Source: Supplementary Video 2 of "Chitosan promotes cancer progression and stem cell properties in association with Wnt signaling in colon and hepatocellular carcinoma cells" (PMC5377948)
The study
The authors culture human colon cancer lines (mainly HT29) and hepatocellular carcinoma lines (mainly Huh7) on plain chitosan membranes (CS), hyaluronan-grafted chitosan membranes (CSHA) or ordinary tissue culture polystyrene (TCP, the control), and compare their shape, behaviour and gene expression.

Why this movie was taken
It is part of the basic description of cell morphology on the membranes, over a culture of up to 72 h. It is a single panel of unlabelled, living cells in grey-scale transmitted light, probably from the real-time cultured cell monitoring system named in the methods; there is no fluorescent marker. The caption gives neither cell line nor substrate. From the order of the text the cells are probably Huh7, but HT29 or another line cannot be excluded; the substrate is probably CS or CSHA. No drug treatment is mentioned. Frame interval, total duration and scale are not given, and no clock or scale bar is visible in the first and last frames.

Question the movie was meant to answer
How do the shape, attachment, movement and arrangement of the cells change, if at all, during culture on the substrate?

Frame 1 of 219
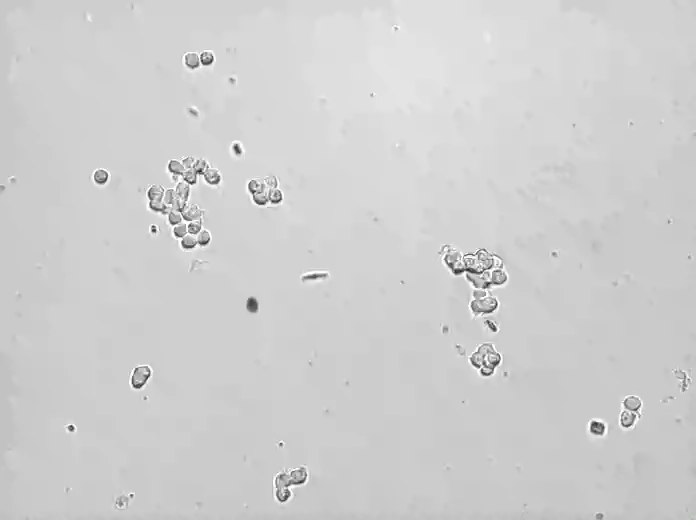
These are carcinoma cells of epithelial origin, probably Huh7 liver cells, whose shape depends on a contest between two kinds of adhesion. On polystyrene, such cells normally grip adsorbed serum proteins through integrins, polymerise actin at their edges and flatten, while cadherins join neighbours into sheets. Chitosan offers few direct integrin ligands, and grafted hyaluronan can engage CD44 without supporting strong spreading; on such surfaces, cortical tension and cell-cell adhesion tend to win, so cells round up and aggregate. The movie will probe whether these cells spread, stay put, or move and merge.

At the start, the cells are barely spread: nearly all are rounded and refractile at their borders, with no broad lamellae. Most already sit in pairs, small groups of three to five, or two larger irregular clusters, with few singles. Individual outlines remain distinct, so the clusters are loose assemblies rather than compacted spheroids. They may have formed by incomplete dissociation at seeding, by early encounters or by division; one frame cannot say. Fine projections at the edge of one cluster may be filopodia or retraction fibres, hinting at some contact with the substrate. Small dark or ragged bodies are probably dead cells or debris. Whether the cells are firmly attached will show only as they move.

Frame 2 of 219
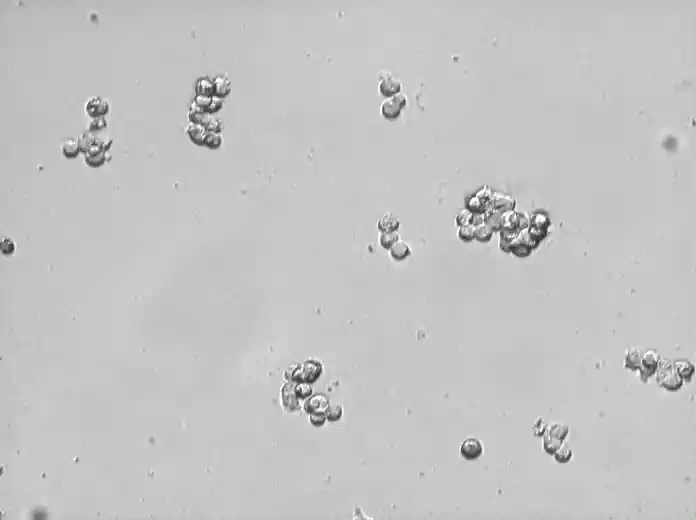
The cells in view are still rounded and held together mainly by contacts with each other, but they are not the cells of the previous frame. No group matches in size or arrangement, the surrounding debris has been replaced, and the few isolated round cells look about a fifth wider. One frame step therefore most likely spans a change of field, magnification or recording, not cell migration or drift. The first frame is not a usable baseline, and this one should serve instead.

What carries over is the state of the population: there are pairs, short chains, irregular clusters and one large aggregate of about twenty cells, with few singles and no broad lamellae. Individual cells still bulge from the clusters, so cortical tension probably still outweighs spreading and neighbours have not compacted. Ragged margins on several groups could be blebs, short protrusions or adhering debris from dying cells.

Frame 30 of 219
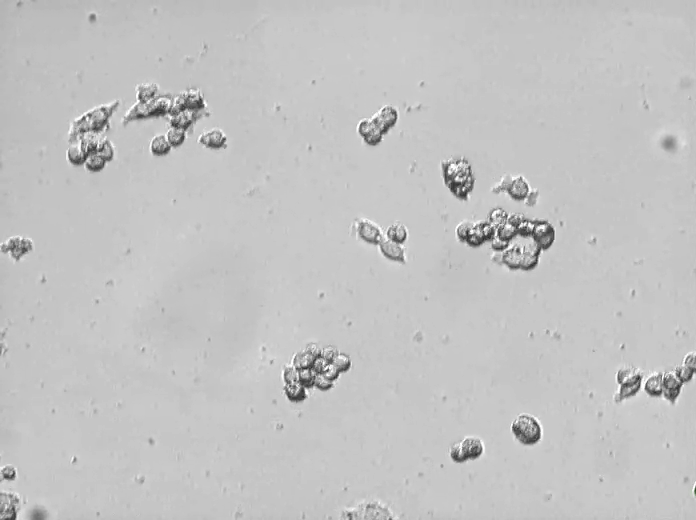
The substrate is proving adhesive enough for some cells to pull on it, so spreading now competes with cohesion. Substrate particles hold their places while clusters change shape, which points to active movement rather than drift. By about frame 16 the central trio has gone from round to spindle-shaped with pointed processes, and spindle cells also extend from the upper groups, probably through actin protrusion and new adhesions.

Where traction exceeds cell-cell adhesion, clusters open: by frame 21 the large aggregate has shed a small compact group and a cell with processes, and its remainder then loosens into a chain with one flattened cell. Cohesion wins elsewhere. The lower cluster reshuffles but stays rounded, and a small group at lower right gathers into one smooth oval body with its cell borders lost, suggesting compaction. The nearby single round cell becomes a touching pair, probably by division. Rounding therefore no longer describes the whole population.

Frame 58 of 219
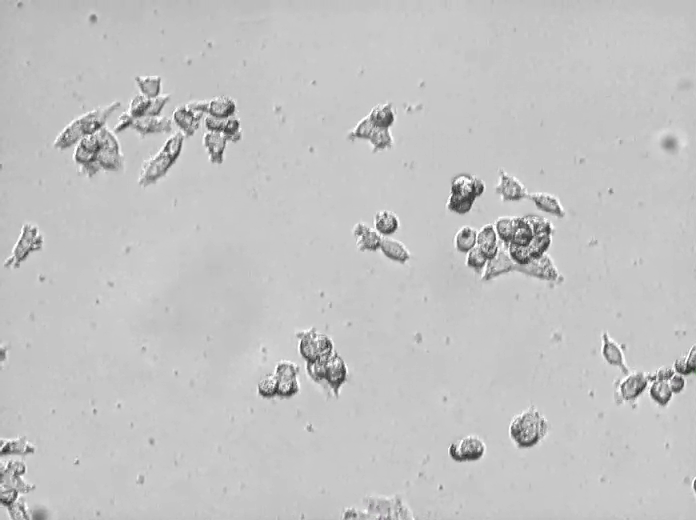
Substrate adhesion is gaining ground across the field, though unevenly. Cells in the upper groups flatten into spindles and polygons, the trio above the centre spreads its lower cells, and a spindle cell extends from the right-hand chain while staying tethered by a thin strand. Probably more cells now have adhesions able to bear actomyosin pulling.

That traction reorganises the clusters in two ways. The lower one splits by frame 49 into a trio and a tighter group, while the large aggregate sheds a few cells and gathers the rest into a rounded mass beside two flattened cells, which may help anchor it. Spreading is reversible: one central spindle retracts its process after frame 53.

Above the aggregate, the cell with processes appears as two rounded cells by frame 44, which then elongate and separate, still thinly linked: probably mitosis followed by respreading. The oval body now shows internal outlines and fine edge projections, so my earlier reading of stable compaction was premature.

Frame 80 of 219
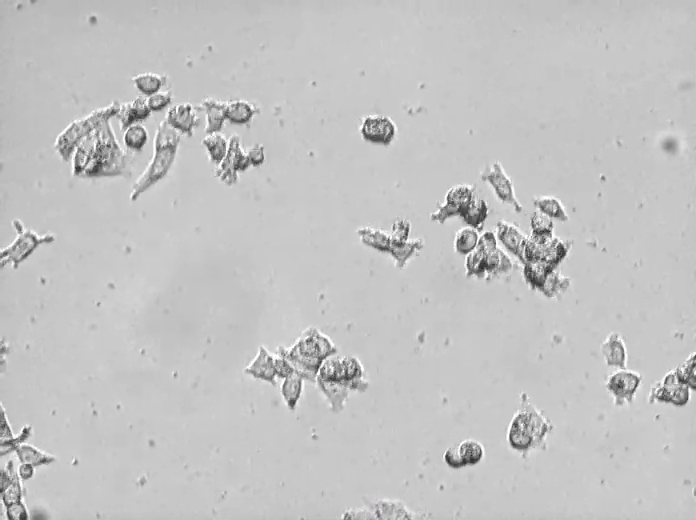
Spreading continues, but adhesion is being made and lost locally, so cells keep exchanging partners rather than settling into a sheet or spheroids. In the lower cluster, the trio flattens from about frame 69, sends out pointed processes and rejoins its former neighbours, which are also spreading. The split I described was therefore reversible.

The large aggregate does the opposite: between frames 69 and 73 a gap opens between its two flattened basal cells, one staying with the small left group and the other with the main mass. Opposing traction probably overcame their junctions, so the suggested anchoring role did not keep the mass whole. Above it, the thin link between the probable daughter cells is gone by frame 62. The compact group reaches down to a round neighbour around frame 69, withdraws, then extends a process.

Cohesion or contractility still wins in places. The upper-central trio pulls in to a compact body by frame 76, and the lower round pair never spreads. A cell that rounds up among the upper groups could be entering mitosis or losing adhesion.

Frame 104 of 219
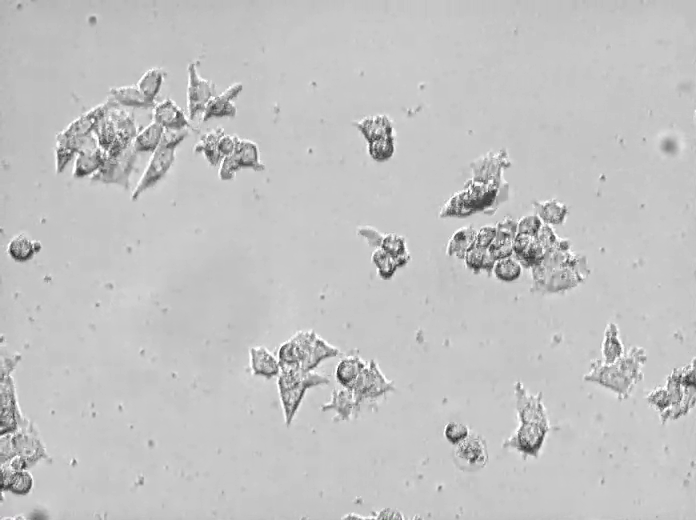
Partner exchange continues, but the balance tips back toward cohesion in the large aggregate. Cells reach across its gap by frame 88, and by frame 104 left group and main mass form one continuous cluster, with rounded cells crowded beside a broad flattened margin. Above it, the compact group and the spindle cell touch, part around frame 92, then rejoin and spread a ragged lamella. Junctions therefore seem able to re-form after traction breaks them. The lower cluster does the reverse, parting again by frame 88 apart from a thin process.

Spreading gains elsewhere: the lower cell of the right-hand pair flattens widely, the oval body elongates, and the compacted upper-central trio reopens with pointed protrusions, so that compaction was also temporary. Yet the central spindles round into a knot by frame 96, and the left-edge spindle cell is round by frame 104, through contraction, adhesion loss or mitotic entry.

One cell of the round pair probably dies: it loses its dark, refractile rim at frame 101 and by frame 102 is a pale, smooth, swollen disc around shrunken granular contents, still so at frame 104. That two-frame change fits sudden failure of the plasma membrane and lytic death, though no viability dye reports it.

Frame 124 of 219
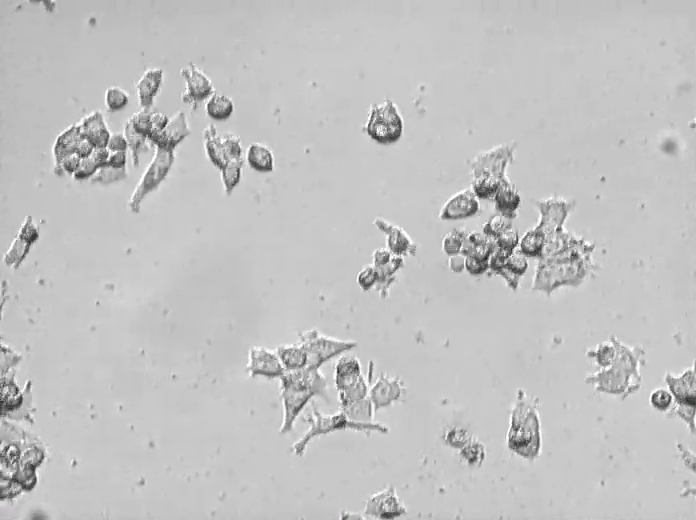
Division now adds round cells while traction and cohesion keep trading places. The left-edge cell stays a sphere until frame 108, is two bodies at frame 109 and then re-spreads. In the oval body at lower right, a spread cell pulls in its corners between frames 107 and 108, stays spherical to frame 110 and is two similar round cells at frame 111; this group then elongates again with spiky edges by frame 121. The leftmost round cell of the large aggregate likewise gives two bodies at frame 124. Rounding, splitting and re-spreading in that order fits mitosis, although no chromosomes are visible.

Elsewhere many spread cells lose their grip: the flattened upper-left group breaks up, most of it drawing into a knot of rounded cells by frame 124 while round singles stand apart nearby. Contractility probably outpaces adhesion there, though some of these cells could also be mitotic. In the lower cluster, a flat cell pulls away into a thin, branched form, probably stretched between a few distant adhesions.

The large aggregate gains a contact with the group above around frame 111, but by frame 124 its round cells have parted from the flattened margin, so that re-formed junction did not last. The swollen cell has collapsed by frame 107, and its partner turns granular soon after; both stay inert, supporting death.

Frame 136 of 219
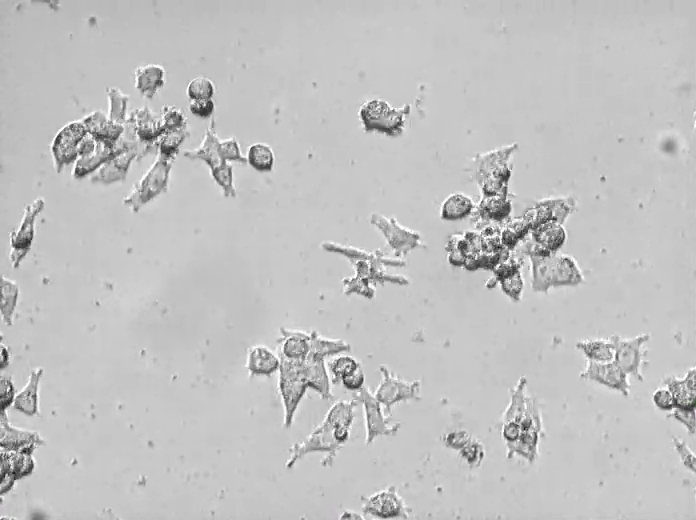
Much of the rounding at frame 124 proves temporary, through re-spreading in some cells and division in others. The upper-left knot loosens into polygons and spindles, and one round single elongates by frame 130 and joins them, so these cells stayed viable and could rebuild adhesions. Another round single divides: a sphere at frame 124, it is two bodies joined by a ragged, blebbing neck at frame 125. Both are drawn onto the triangular cell beside them by frame 130, that cell withdraws its processes, and two stacked round cells stand there by frame 134. In the lower-right oval body, a round cell also becomes two at frame 131.

The central knot extends long, straight processes from about frame 128, probably actin-driven protrusion, though retraction between fixed adhesions can look similar. In the lower cluster, the thin branched cell loses its right-hand limb around frame 131 and broadens into a flat body, so its stretched form was transient as well. Beside it, a round cell looks like two overlapping bodies by frame 134, either mitosis or a neighbour behind it, while a spread cell at the cluster's left edge rounds and separates by frame 136.

The large aggregate reconnects with its flattened margin around frame 134: rounded cells bridge the gap and crowd over the margin as its broad sheet draws in and partly opens. Cohesion can therefore rebuild the cluster without making it compact. The dead pair remains inert.

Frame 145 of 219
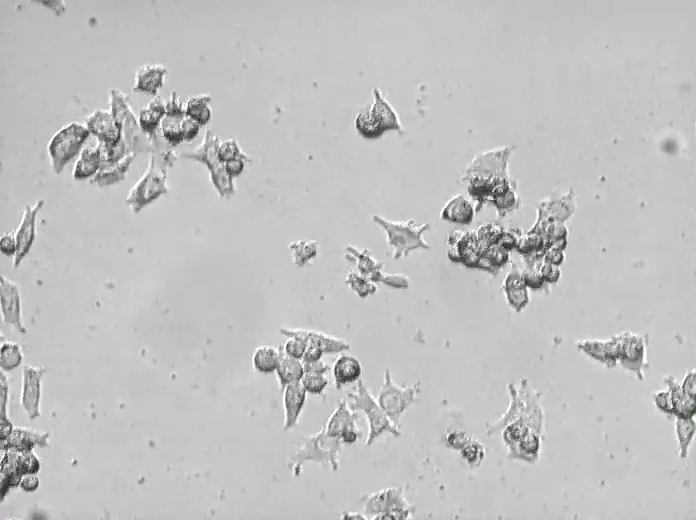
Several rounding events in this interval look like division rather than loss of grip. At the aggregate's margin, a flattened cell rounds by frame 139 and two smaller bodies occupy its place by frame 142; a cell in the right-hand trio rounds at frame 137 and becomes two by frame 142. The upper sphere of the stacked upper-left pair turns into several blebbing bodies between frames 137 and 138, and another round single there reaches the spindle cells by frame 139 and appears as two by frame 141. In other cells, adhesions to the substrate are dismantled at mitotic entry (PMC9106588) while those to neighbours can strengthen (PMC10104879), so proliferation probably feeds rounded cells into the clusters. Without visible chromosomes, this remains an inference.

Elsewhere, traction and cohesion still compete. The group above the aggregate separates by frame 139, while the upper-left blebbing group joins a crescent of rounded neighbours by frame 143. The central knot loses its long process, leaving a small body at its far end, either a detached cell or a fragment.

In the lower cluster, the polygonal cells contract into rounded ones from about frame 142, whereas the flat body below them stays spread and thin. Beside them, the two overlapping bodies of frame 134 read as one round cell by frame 141, so a division there is unlikely.

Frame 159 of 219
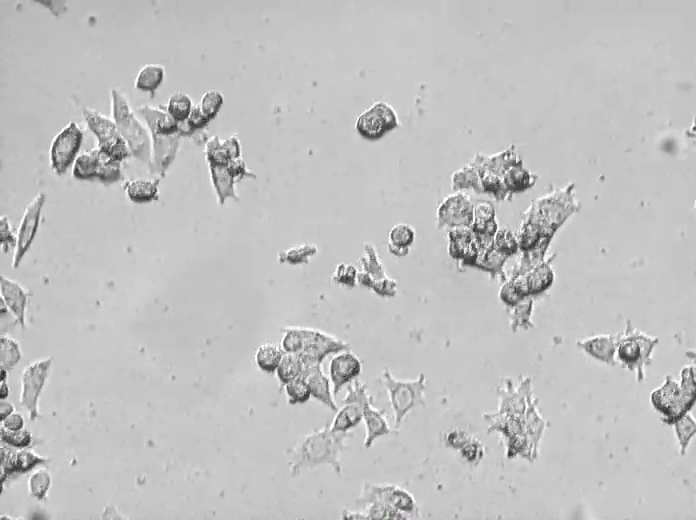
Cohesion and spreading now advance together in several groups, as cells flatten against both substrate and neighbours. In the lower cluster, the tail at its base retracts by frame 147 and rounded cells broaden into a more continuous patch; the round single beside it becomes teardrop-shaped and joins by frame 152, probably through new junctions. The large aggregate's right side similarly trades many small round outlines for broader, smoother bodies, while its flattened left neighbour makes contact around frame 154. The oval body also spreads, its round cells becoming indistinct.

Elsewhere, contraction wins quickly. The central star-shaped cell narrows by frame 154 and is round by frame 157, with a small appendage, perhaps a retracted process or bleb. The lowest upper-left cell loses its link and rounds by frame 154, then becomes oval. Either could be entering mitosis or losing adhesion; neither has clearly divided. The upper-central trio compacts again. The dead pair remains inert.

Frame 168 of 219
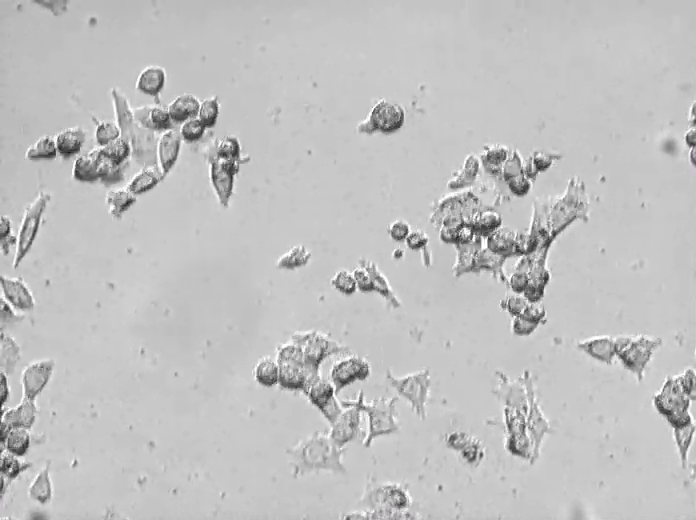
Proliferation is now clearly visible, and it resolves both cells I left open. The rounded central cell stays spherical through frame 164, elongates with a pinched waist and bulging poles at frame 165, and is two smaller round cells by frame 166. That sequence fits cytokinesis by a contractile actomyosin ring, with polar blebbing. One daughter already carries a thin process at frame 168. The lowest upper-left cell is two round bodies at frame 160, which elongate and re-spread by frame 168. The leftmost upper-left cell rounds at frame 161, then appears as two blebbing bodies at frame 167, probably another division. Rounding therefore often reflects mitosis, with substrate adhesion regained afterward.

Around the aggregate, cohesion weakens above while spreading grows below. The upper group opens into an arc of separate cells, and a flattened cell at the aggregate's base widens with spiky edges. Its tail contracts into a rounded cluster by frame 165. In the right-hand pair, the raised round body merges into a flatter polygonal outline, suggesting re-spreading.

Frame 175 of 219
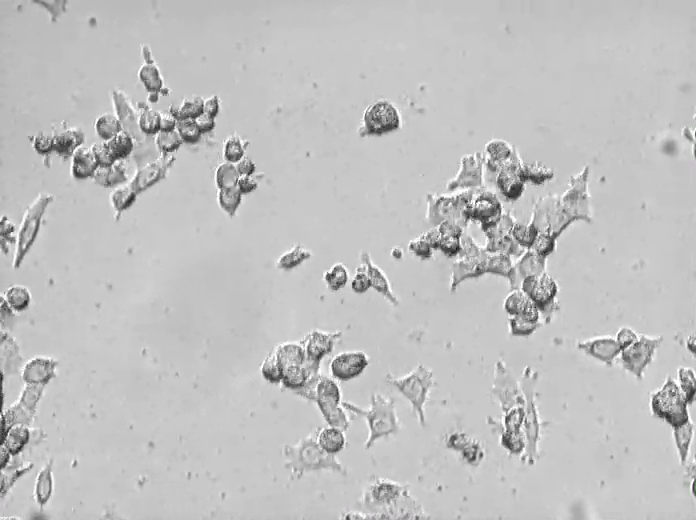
Cohesion recaptures the products of division here: the two central daughters draw together by frame 170, travel toward the large aggregate as one compact body and reach its left edge by frame 173, where they remain. Their quick, directed approach suggests active crawling, perhaps pulling on a fine process, since nearby debris holds still. The small body they leave behind is probably a fragment rather than a cell. Inside the aggregate, traction still works against this gain: an interior gap widens as neighbours pull apart around it, while tail cells swell into smoother, rounder bodies.

Elsewhere, rounding dominates. In the lower cluster, one cell rounds into a separate smooth oval and a flat basal cell becomes spherical by frame 173; a left-edge spindle is round by frame 174. These may be entering mitosis, but none has divided yet. The right-hand pair again shows a round body between its spread cells, so the re-spreading I suggested was brief or misread. The upper-left single suddenly elongates at frame 175, with a process at one end and bleb-like bodies at the other, division or re-spreading.

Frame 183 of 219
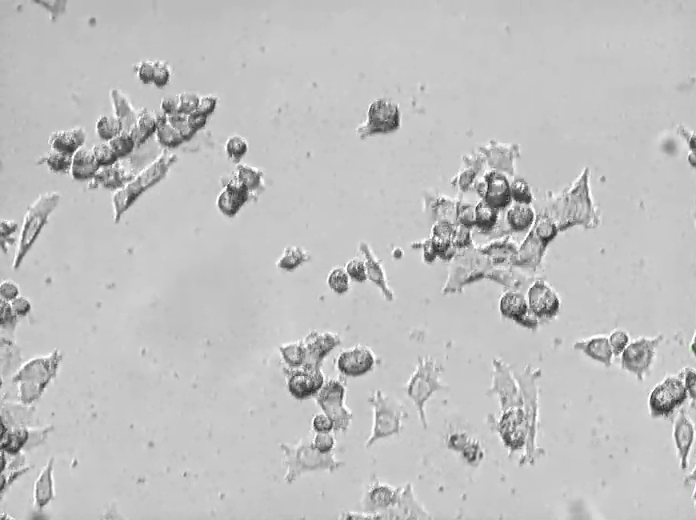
Division resolves several of the rounding events I left open. The upper-left single is two bodies by frame 176 and a pair of round cells by frame 183, so its bleb-like end at frame 175 was probably late cytokinesis. The spherical basal cell of the lower cluster becomes two smaller cells by frame 180, and the round left-edge cell probably follows by frame 182. The separate oval cell beside the lower cluster has still not divided.

The large aggregate closes its interior gap by frame 178: a flat cell fills the space as rounded cells crowd above it, while its upper margin flattens into a spiky sheet. Its rounded tail nevertheless detaches by frame 182, so cohesion gains in one part and fails in another.

Smaller groups show the same contest. The central round cell closes on its round neighbour and the spindle, forming a chain by frame 183. At the right end of the upper-left cells, a spindle-shaped group resolves into round cells by frame 176 and then compacts, leaving one round cell apart above it. The dead pair remains inert.

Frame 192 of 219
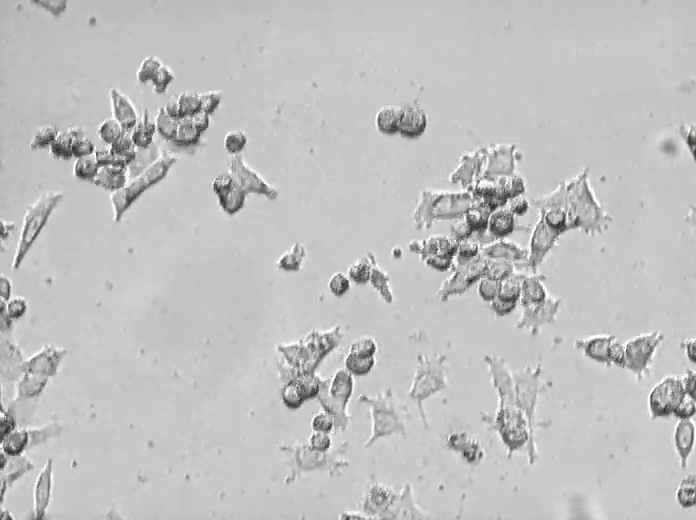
Division continues to add round cells while neighbours regain traction. The separate oval cell beside the lower cluster, undivided until now, develops a cleft by frame 191 and is two bodies at frame 192, supporting mitosis. The compact body above and left of the large aggregate withdraws its process by frame 185, elongates, then furrows around frame 187 into two round bodies. This resembles cytokinesis, but the body descends from the trio that packed together earlier and has shown internal outlines since, so two cells already present and losing their tight contact is at least as likely.

In the large aggregate, the detached tail regains contact from about frame 185, and its cells spread a spiky lamella outward while bridging back to the basal margin by frame 191. Its separation was therefore brief. Elsewhere traction pulls the aggregate apart: a left-hand cell flattens into a broad rectangle, and the right-hand spread cells draw away from the rounded core, leaving a thin strand, probably a stretched contact or retraction fibre.

The group below the upper round single re-spreads into a tripod, linked to that cell, while the leftmost upper-left knot loosens into a chain. The central chain opens as its outer round cell parts from the middle one by frame 191.

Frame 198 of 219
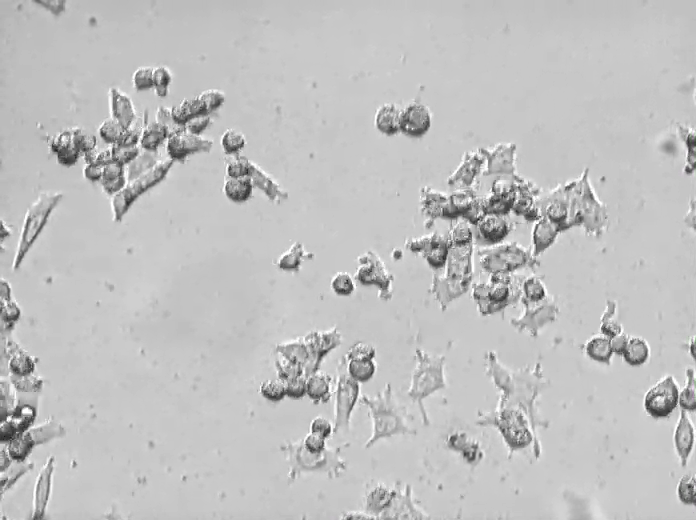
Division happens quickly here, and its products rejoin neighbours. In the right-hand trio, the flat triangular cell rounds and pulls free between frames 193 and 194, then is two bodies of unequal apparent size by frame 195, probably mitosis. The pale band across it at frame 194 could be a chromosome plate, but without a DNA marker that is a guess. The smaller body contacts the middle cell by frame 196, and the left cell then rounds as the middle one sends out a process.

In the large aggregate, the broad left-hand cell contracts from about frame 196 as core cells spread over its place, and the core reconnects with the right-hand spread cells. Below, another cell flattens into an upright rectangle, leaving gaps beside it, so the mass reshuffles without compacting.

The upper tripod's base resolves into two round cells beside a spindle by frame 196. The leftmost chain gathers into a knot as its right-hand neighbours loosen. In the central group, the spindle draws up against the middle cell from frame 193, and the outer round cell stays apart.

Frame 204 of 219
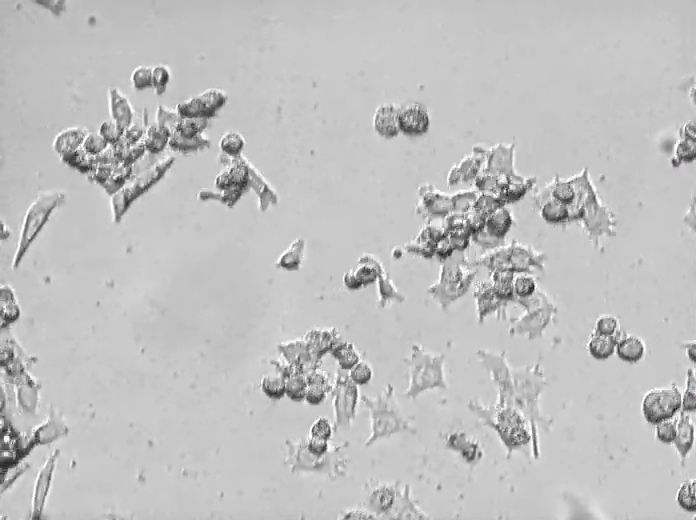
Cohesion gathers rounded cells into rows and arcs, although nearby spread cells keep their hold on the substrate. The lower cluster recaptures the round cells beside it: its upper edge reaches them around frame 200, and by frame 201 they form a continuous arc down to the spindle, probably through new cell-cell junctions. The large aggregate instead loses its right-hand spread cells by frame 199, so the reconnection I noted at frame 198 was brief. Its remaining round cells crowd onto the upper part of the upright rectangular cell and, by frame 204, pack with the left group into a tighter row, leaving flat cells exposed below.

Traction also reverses quickly in single cells. The star-shaped cell below the aggregate retracts its long tail between frames 198 and 199 yet stays flat, suggesting release of one distant adhesion. The central chain re-forms as its round cell rejoins the neighbour, which extends a process. The right-hand trio ends as three round cells, its upper process gone, while the upper-left tripod extends a new one.

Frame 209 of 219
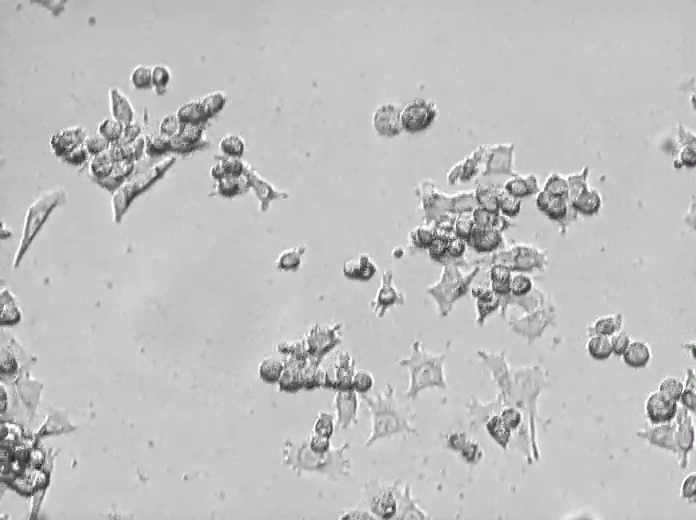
Cohesion and contractility dominate in the lower cluster, where the arc proves to be a brief arrangement: its right limb separates from the upper cells by frame 206, then the round cells swing down and join the lower row by frame 208, closing the gap. Surviving junctions probably act as pivots while cortical tension pulls the limb in.

Elsewhere, contacts and substrate grip give way. The central chain thins and breaks by frame 208, leaving two round cells packed together and a star-shaped cell with processes at both ends. Beside the large aggregate, the right-hand spread cell withdraws its broad lamella and is round by frame 207, while its neighbours gather against it; no division of it is visible yet. In the star-shaped group below, a raised cell resolves into two bodies by frame 209, either mitosis or the separation of overlapping cells.

In the upper-central pair, the left cell loses its dark rim gradually and is paler, broader and granular by frame 209, while its partner stays dark and refractile. That suggests a slow decline in viability, though thinning against the substrate could look similar.

A small fourth body lies within the right-hand trio, so my count of three may have missed a cell.

